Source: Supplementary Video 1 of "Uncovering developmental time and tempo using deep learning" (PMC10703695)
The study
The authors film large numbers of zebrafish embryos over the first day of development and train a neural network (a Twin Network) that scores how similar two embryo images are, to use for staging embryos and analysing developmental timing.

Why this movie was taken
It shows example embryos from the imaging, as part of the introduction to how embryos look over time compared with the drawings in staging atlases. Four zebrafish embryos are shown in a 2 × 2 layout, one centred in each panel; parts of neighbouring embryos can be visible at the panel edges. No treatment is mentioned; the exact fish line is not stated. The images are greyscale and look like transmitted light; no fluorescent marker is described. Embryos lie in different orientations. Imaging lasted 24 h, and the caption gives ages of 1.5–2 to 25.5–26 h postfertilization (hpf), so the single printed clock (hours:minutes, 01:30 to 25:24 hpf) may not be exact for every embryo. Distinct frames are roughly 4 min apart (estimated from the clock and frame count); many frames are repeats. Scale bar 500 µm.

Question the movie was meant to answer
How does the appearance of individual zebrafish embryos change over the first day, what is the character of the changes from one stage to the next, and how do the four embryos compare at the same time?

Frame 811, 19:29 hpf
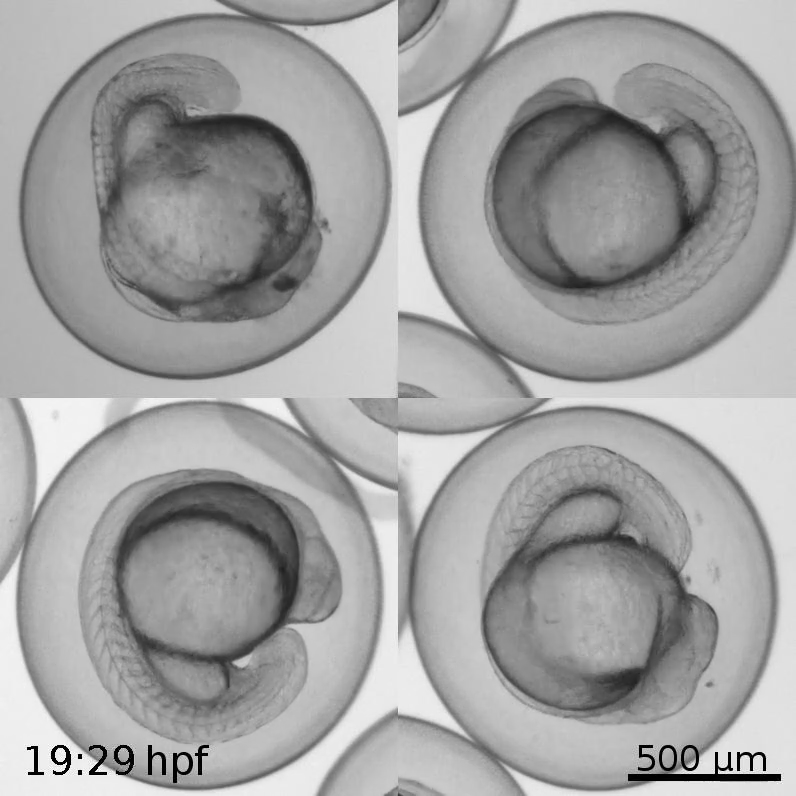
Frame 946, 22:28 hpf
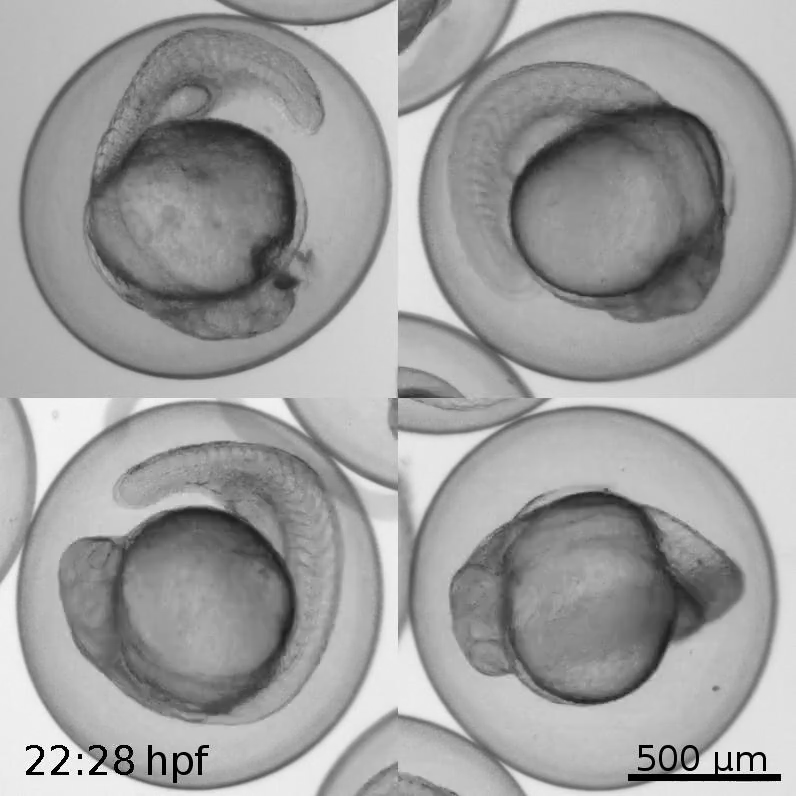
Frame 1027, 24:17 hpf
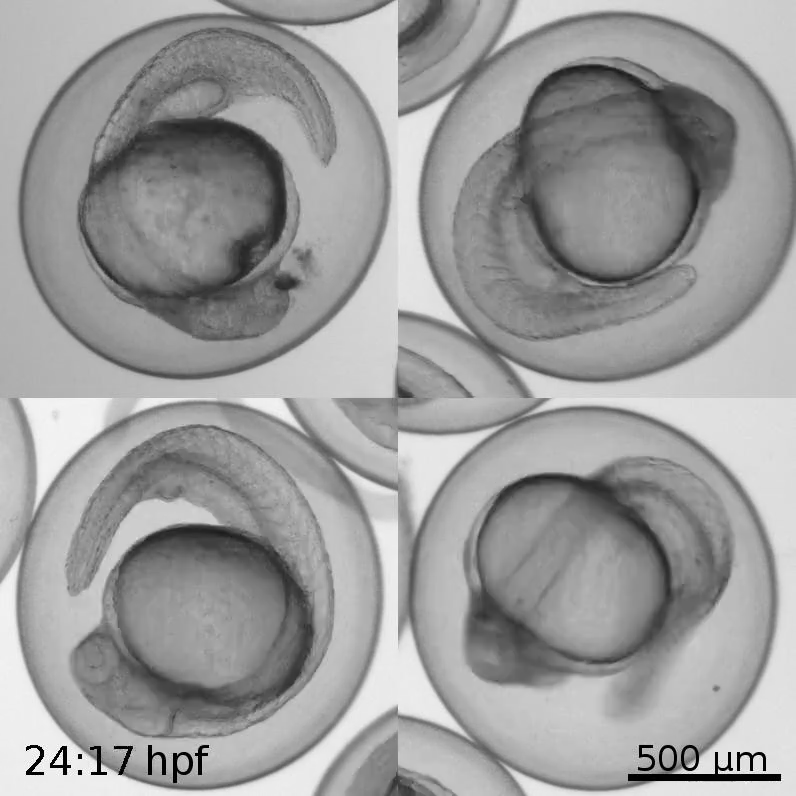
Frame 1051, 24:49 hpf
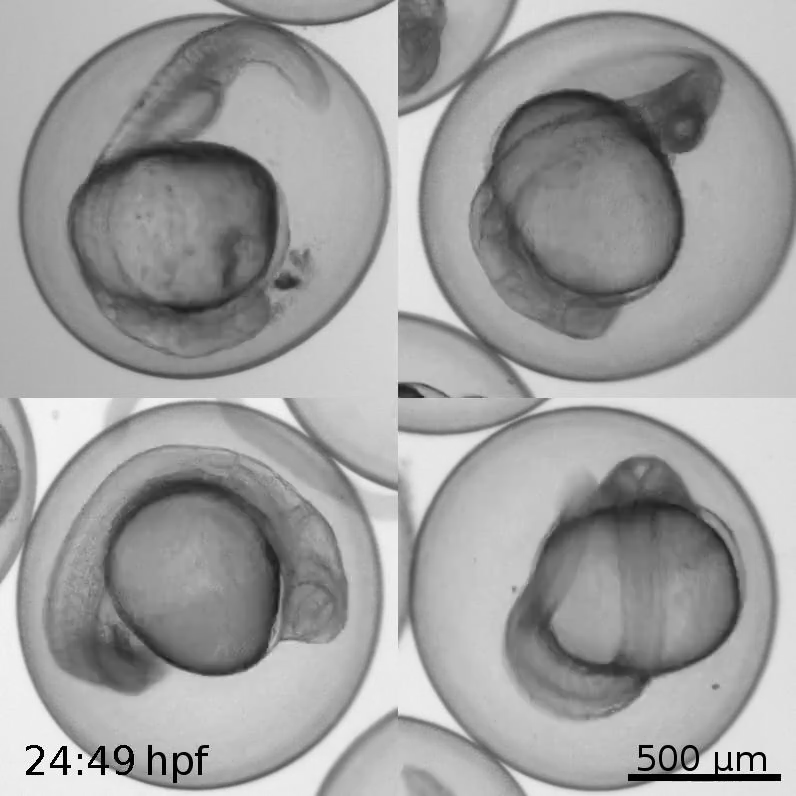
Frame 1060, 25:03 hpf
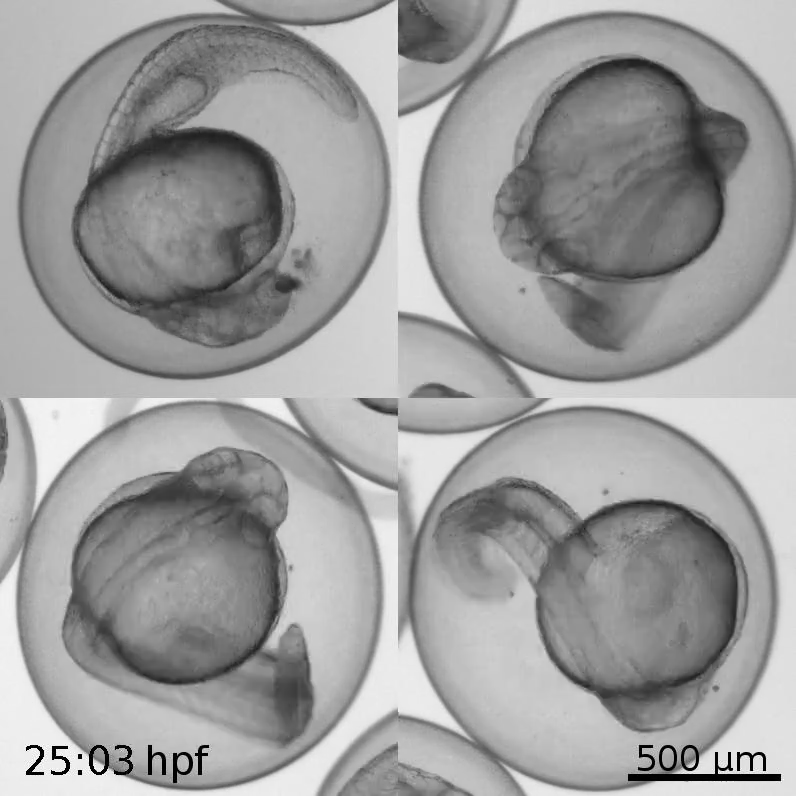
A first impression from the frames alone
Trunk and tail stay on schedule while the head and anterior yolk degenerate. Seen: opaque tissue spreads at the head-yolk junction by 17:13-17:53, yet the tail lifts off the yolk, somites become chevrons, a yolk extension forms by 19:16, and the tail keeps lengthening to 25:24 alongside the siblings. Known: posterior growth depends on tail-bud progenitors, and segmentation timing is largely local. Inference: trunk tempo runs largely independently of local anterior damage. For an image-based staging method this is a useful test case, because one embryo carries a normal posterior stage and an abnormal anterior one.

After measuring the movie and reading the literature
Tail keeps growing after sudden head damage
In one untreated zebrafish embryo out of four, the front of the head darkened abruptly at about 17 hours and shed material, yet the tail kept growing and began to move with no large delay that could be measured, and an eye-like ring was visible in the damaged head at the end.

The decisive test, a somite count, could not be done, and one embryo of four is affected. What follows excludes only a large tail delay.

The top-left 'example' embryo is not healthy. Its anterior margin is dark and uneven by 13-15 h. At about 16:58, between kept frames 695 and 697, the front of the head darkens by 7.7 grey levels, about twice the largest step in any of three sibling heads; tissue beyond the new dark nodule darkens too. A clump then stays fixed while the head withdraws from it. The cloudy area keeps a sharp rear edge for about 45 frames, and a second darkening moves forward from the back of the head. Rupture and cell death are inferences without a marker. Opacity is deepest around 20 h and partly lifts, though head movement contributes, and an eye-like ring is visible at the end. 'Degenerates' is right for some hours and too strong afterwards.

The tail keeps growing: that is seen. Whether it is on time is only partly supported. Before the lesion this embryo was already in the later pair with the top-right sibling. At frame 811 its free tail measures 174 um against 183-185 um, and at the end 541-561 um against 363-610 um. First movements come at 869-875 against 863-865 in that sibling. Against this, its tail seems to lift off the yolk later than that sibling's, sustained movement is scored later (927 against 831-863), and total motion is several-fold lower, though it flexes its tail without rolling. My length points also imply growth faster than published rates between 811 and 851, so they err by tens of micrometres. A slowing of some 16% would be missed.

Posterior development without a healthy head is expected. In the nearest paper opened, tail explants lacking the anterior body elongate, segment and twitch, about 16-18% slower. What is left as new is one spontaneous, attached, head-only example, less precise than that experiment. It does not show that trunk tempo is independent of the head. No similar embryo appeared in sampled frames of three other movies (0 of 3).

The source reports that 1% of embryos develop abnormally and sorts 'other abnormal' embryos in cleaning, but its caption does not flag this one. Figures 1, 3 and Extended Data 2, 5, 7 do not show it; the remaining figures were not opened. The practical point is a possible test image for staging networks. Focal forehead ablation at 17 h with counted somites would decide.

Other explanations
1. Mild whole-embryo or posterior delay after the lesion: 0.3. For: tail lift-off later than TR, sustained movement later. Against: it was late already before the lesion, and first movements match TR.
2. Gradual brain-wide degeneration (mutant-like neural death): 0.25. For: early mottling, opacity reaching the whole head. Against: abrupt step, stationary edge, later eye ring.
3. External debris over a normal head: 0.05. For: the clump stays fixed as the head moves. Against: it arises inside the head outline, and head tissue beyond it darkens.
4. Lighting, focus or splice artefact: 0.02. Against: confined to one head, background-normalised band also drops, no near-duplicate kept frames.
5. Trunk failure from low motion: 0.05; the tail flexes at 947.
(Rivals 1 and 2 can both hold with a head lesion; numbers do not sum to 1.)

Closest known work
Nearest opened: PMC9789989 (passages read). Zebrafish tail explants without the anterior body keep elongating and segmenting, twitch, and reach comparable final length; elongation ~18% and somite period ~16% slower. Same: posterior axis proceeds without a healthy anterior. Differs: surgery, counted somites, many samples. Left as new: one spontaneous head-only lesion with the trunk attached, n = 1, less precise than the known result.
PMC10703695 (source, opened): spontaneous abnormal embryos as a class.
Not opened, abstracts only: PMC11643631 and PMC4803185 (cell-autonomous segmentation timing); PMC10250202 (EmbryoNet). Searches for head necrosis with normal trunk and coiling without brain input gave no direct match; zebrafish head-necrosis mutants and spinal origin of coiling are established knowledge not checked here.

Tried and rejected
Somite counting (too coarse and oblique). Cleavage phase from frame differences (irregular peaks). Automatic sustained-movement onset gave TL 927 against 831-863 in siblings; I read individual values instead because TL does not roll, but this result counts against the claim and is reported above. Dark-minimum tracker jumped to the yolk notch at 837-893. Anterior-yolk box confounded by embryo movement. Kymograph after ~870 reflects head movement. Twin Network restaging and ablation could not be run.

